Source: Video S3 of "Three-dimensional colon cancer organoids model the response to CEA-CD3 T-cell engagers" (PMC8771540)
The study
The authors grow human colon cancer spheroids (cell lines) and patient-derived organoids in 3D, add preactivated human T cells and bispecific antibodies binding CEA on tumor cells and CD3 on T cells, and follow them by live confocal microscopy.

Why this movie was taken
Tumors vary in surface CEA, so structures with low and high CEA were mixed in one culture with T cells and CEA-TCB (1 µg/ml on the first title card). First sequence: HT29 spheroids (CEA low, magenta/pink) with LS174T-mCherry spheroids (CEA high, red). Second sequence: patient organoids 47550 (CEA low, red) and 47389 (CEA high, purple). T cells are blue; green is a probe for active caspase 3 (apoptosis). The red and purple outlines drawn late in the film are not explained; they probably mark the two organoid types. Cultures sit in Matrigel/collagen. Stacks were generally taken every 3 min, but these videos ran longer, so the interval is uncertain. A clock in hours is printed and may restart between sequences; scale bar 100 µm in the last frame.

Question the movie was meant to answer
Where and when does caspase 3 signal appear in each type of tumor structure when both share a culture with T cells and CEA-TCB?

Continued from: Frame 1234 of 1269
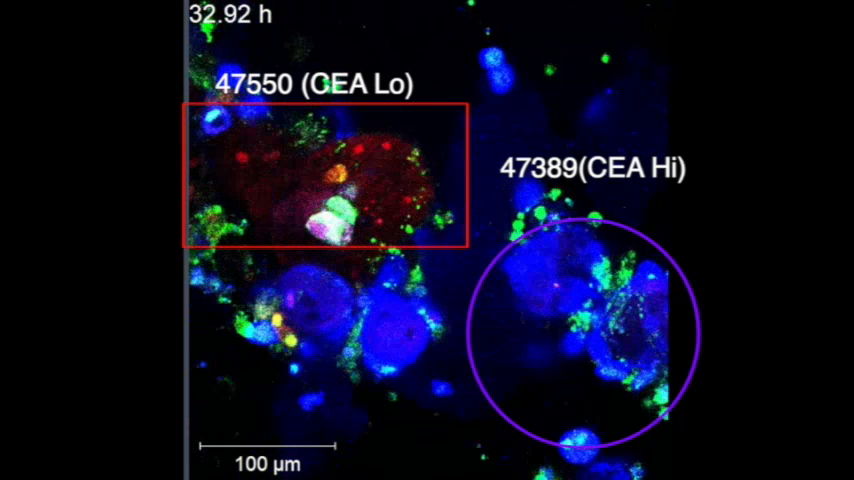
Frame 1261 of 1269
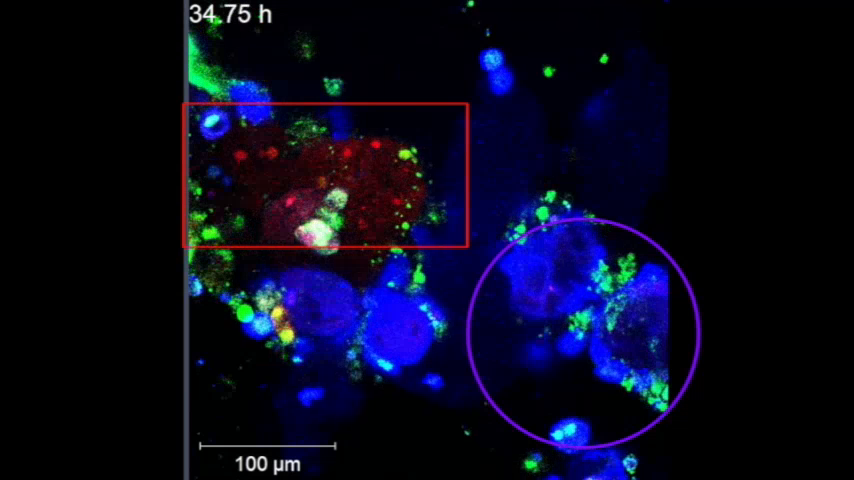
Apoptosis has levelled off rather than swept through the organoids, while some dying cells are being dismantled. Inside the larger 47550 organoid, the caspase-positive luminal bodies shrink and separate, and a neighbouring pale body gains caspase signal. A nearby spot carrying both 47550 dye and caspase signal fades almost completely by 34.6 h. The tinted haze around them has a smooth limit, so leaked contents are probably held in a lumen. The organoid's body stays mostly negative, although one outer-edge spot enlarges from 33.4 h.

In the larger 47389 organoid, caspase signal within the body persists, still covering about 17% of the central patch at 34.7 h, and gathers from fine specks into a streak running inward from the upper border; marginal clusters persist too. Inward attack has therefore held but not advanced, although cells lying over the organoid could give the same picture. Debris between the smaller 47389-like organoids thins by about half, yet both survive, and the former bridge shows darker internal compartments without matching caspase signal, perhaps lumens.

A broad caspase-positive mass enters beyond the 47550 group from about 34 h, probably drifting debris. Killing thus remains partial in both organoid types after nearly 35 h.

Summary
CEA-TCB is designed to link CEA on tumor cells to CD3 on T cells; in other work this triggers perforin and granzyme release and activates caspase 3. In the cell-line culture, CEA-high LS174T showed caspase 3 at its margin by about 1.5 h, then in more spots and neighbourhoods, especially along its lower edge from 11 h. CEA-low HT29 showed one weak edge patch from 2.5 h and isolated spots from 6.3 h. In its uppermost lobe, signal began at 8.7 h, spread through one flank by 11.1 h, and that flank was lost by 13.3 h. Most HT29 tissue survived to 14 h.

In the organoid culture, T-cell signal surrounded CEA-high 47389 at 0 h, but caspase 3 first rose beside CEA-low 47550 (a cluster already weakly positive at 0 h), then along its edge (mainly 5.3–6.5 h). The 47389 borders followed from about 9 h, overtook the larger 47550 at about 24 h, and specks entered the larger 47389 body from about 30 h and persisted, while those on 47550 thinned after 22 h. Some dying bodies fragmented and faded. Both types kept mostly caspase-negative bodies at 34.8 h, so visible killing was mainly marginal and incomplete.

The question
The movie answers partly. For the cell lines, the timing is fairly clear: LS174T is positive earlier and more widely, mainly at margins and clefts (frames 127–445), while HT29 follows at isolated sites and then loses a flank (352–604; compare both in 604). For organoids, the order is not CEA-high first: specks appear at 47550's edge (760–853), then at 47389's borders (853–907), with 47389 ahead by 1174 and its body involved by 1234. T-cell and tumor signals overlap at 47389, so some positive cells may be T cells.

This movie has one field per pair and no control. In the paper's companion recordings with an irrelevant antibody, HT29 still carries caspase-positive cells at its edge, LS174T shows some spots but far fewer than with CEA-TCB, and a different CEA-low organoid (53436) bears caspase-positive debris along one side from the start. The early 47550 signal may therefore be background death. Other patient organoids were killed when CEA was high and resisted when it was low (PMC6463631), and soluble IFN-γ and TNF can kill antigen-negative neighbours (PMC11967296), but neither CEA dependence nor bystander killing is established here.

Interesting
1. An HT29 lobe lost its caspase-positive flank while the remainder stayed compact (8.7–13.3 h). Survivors may extrude dying neighbours and preserve the tumor's barrier. The loss is fairly certain, extrusion less so. Image membrane and actin reporters in 3D, and inhibit ROCK in tumor cells before adding T cells.

2. A body of about 30 µm inside the larger 47550 organoid became caspase-positive from about 7 h, stepped up at 26 h and split at 31 h while the surrounding tissue survived. It may be shed cells dying in a lumen, independently of T cells; a similar mixed-dye body sits inside a 53436 organoid in a companion recording. Confidence is moderate. Compare cultures without T cells or CEA-TCB, and stain the lumen's border and epithelial and T-cell markers.

3. T-cell signal covered 47389 for about 30 h before caspase 3 appeared much within the larger organoid's body. Engaged T cells may be exhausted or physically excluded, or the target may resist granzyme; tumor dye in that channel could also mimic coverage. Confidence is low. Use genetically labelled T cells, single-dye controls, and calcium, degranulation and granzyme reporters.

